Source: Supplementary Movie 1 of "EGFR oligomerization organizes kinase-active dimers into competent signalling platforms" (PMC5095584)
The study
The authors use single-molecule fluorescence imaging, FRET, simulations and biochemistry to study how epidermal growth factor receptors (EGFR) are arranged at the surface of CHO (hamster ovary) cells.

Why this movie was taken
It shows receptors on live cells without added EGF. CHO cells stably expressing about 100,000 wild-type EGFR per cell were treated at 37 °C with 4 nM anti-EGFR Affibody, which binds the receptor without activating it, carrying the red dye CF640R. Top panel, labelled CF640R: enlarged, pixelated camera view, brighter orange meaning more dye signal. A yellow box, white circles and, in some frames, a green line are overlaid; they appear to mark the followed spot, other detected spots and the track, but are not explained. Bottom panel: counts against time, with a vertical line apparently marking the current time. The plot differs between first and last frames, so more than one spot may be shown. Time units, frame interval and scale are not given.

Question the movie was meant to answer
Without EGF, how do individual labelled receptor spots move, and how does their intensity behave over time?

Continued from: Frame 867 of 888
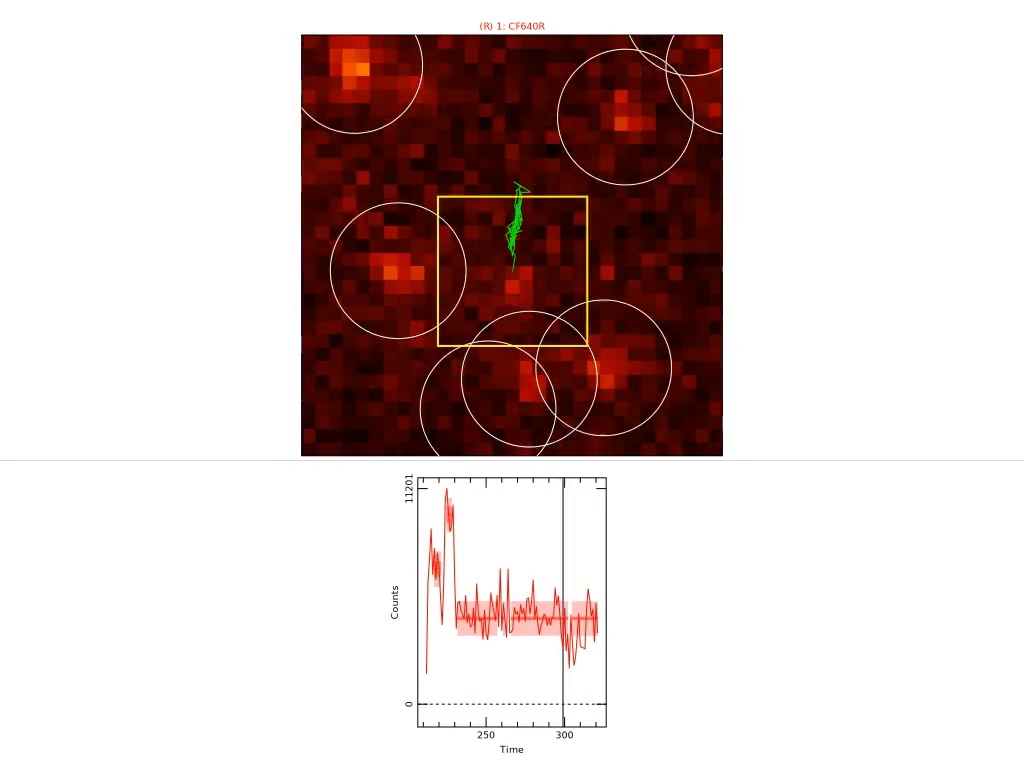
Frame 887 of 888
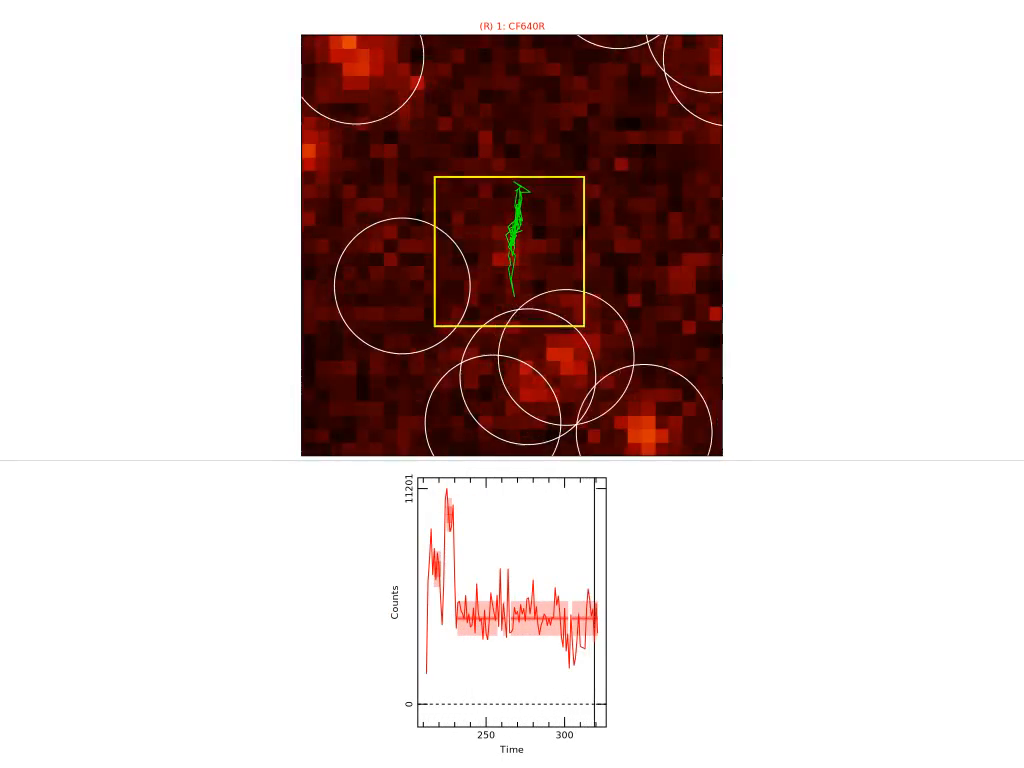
The fifth EGFR reversed within its corridor. It advanced about one more camera pixel, reaching its farthest point between times 301 and 305, then came back by more than three along almost the same line, so the strip is now eight to nine pixels long and still narrow at that end. The drawn path is partly filled in here, because the spot was apparently not located in most frames, but the dim spot itself can be seen moving out and back. Retracing favours a receptor shuttling along a cortical actin corridor or membrane fold over one-way motor transport, though a vesicle on a filament can also reverse. It turned well short of its labelled neighbours, so no contact explains the reversal.

Its measured signal fell to roughly 2,000 to 3,000 around times 299 to 313, then returned to about 4,500. Recovery excludes permanent bleaching. The measuring position lagged more than a pixel behind the receptor at 299 to 301, so part of the dip may be tracking; blinking, noise or membrane lifting out of focus remain possible.

The neighbours change faster. One fades by 309 without much movement, probably a dye going dark. Another, five to six pixels from a second receptor, wanders away and then closes to about three, but the pair stays too briefly in view to show ligand-independent binding.

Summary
EGFR is a single-pass receptor kinase that diffuses in the plasma membrane. Here a non-activating Affibody reports labelled receptors without added EGF; unlabelled partners stay dark. Five followed spots, each with its own clock, show confinement with occasional runs. The first wandered after about time 195, then settled at twice its earlier signal until lost near 315. The second flickered from 175, its followed position shifted quickly between 195 and 201, and it was too faint to locate in most frames after 231. The third ran briefly between 65 and 77 while keeping about 13,700 counts, then stayed trapped to at least 287. The fourth halved from 5,700 to 3,000 counts near 245 while staying in its patch; at about 385 the tracker apparently switched to a brighter receptor three to four pixels away, while a dim spot like the resident remained. The fifth shuttled along a narrow strip until about 320, reversing between 301 and 305. Resting receptors therefore appear locally restrained, probably by the cortex or slow membrane structures, and may associate for short or long periods. Work in other cells also finds unliganded EGFR switching between free, confined and immobile states (PMC4648588). Brightness cannot separate binding from shared confinement, blinking or tracker swaps.

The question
The movie answers partly. For movement, the answer is fairly clear for the brighter examples: receptors mostly explore small patches, with an occasional run (frames 337, 449 and 643), and one follows a narrow strip (867 and 887). The dim stretches of the first and second spots are less reliable, because positions there seem to be filled in. Intensity holds long plateaus interrupted by rises, dips and abrupt losses. The best hint of two labelled receptors together is the fourth spot's halving (643), followed by the third spot's steady signal during its run (337). The first and third traces end without a half-level step (225, 529), which weakens a two-dye reading. Five chosen spots, without calibrated dye brightness, a second colour, scale, time units or an EGF comparison here, cannot establish dimers, rates or typical behaviour.

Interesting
1. The fifth receptor retraced a strip eight to nine pixels long and mostly about one wide (867, 887). It could follow a channel between actin fences, a membrane fold or a filament-bound vesicle. I am confident of the shape, but not of its cause. Imaging actin, membrane and microtubules together, then disrupting actin or microtubules, would discriminate.

2. The third assembly kept its brightness through a run and then long trapping (337 to 529). This could be a stable ligand-independent complex, though one bright dye or a coated pit would look similar. Confidence is low to moderate. Two-colour Affibody tracking with a clathrin marker, and dimer-interface mutants, would test it.

3. The fourth trace rose from 3,000 to 16,700 as its fitted position moved (755), but a dim spot persisted beside the original patch, with unchanged brightness when the bright one later halved (867). The surge is therefore probably a second receptor, or several, arriving or becoming visible nearby, and not clustering of the resident. I am fairly confident of the switch, but not of the newcomer's origin. Faster two-colour imaging, and washing out free Affibody to exclude new binding, would help.

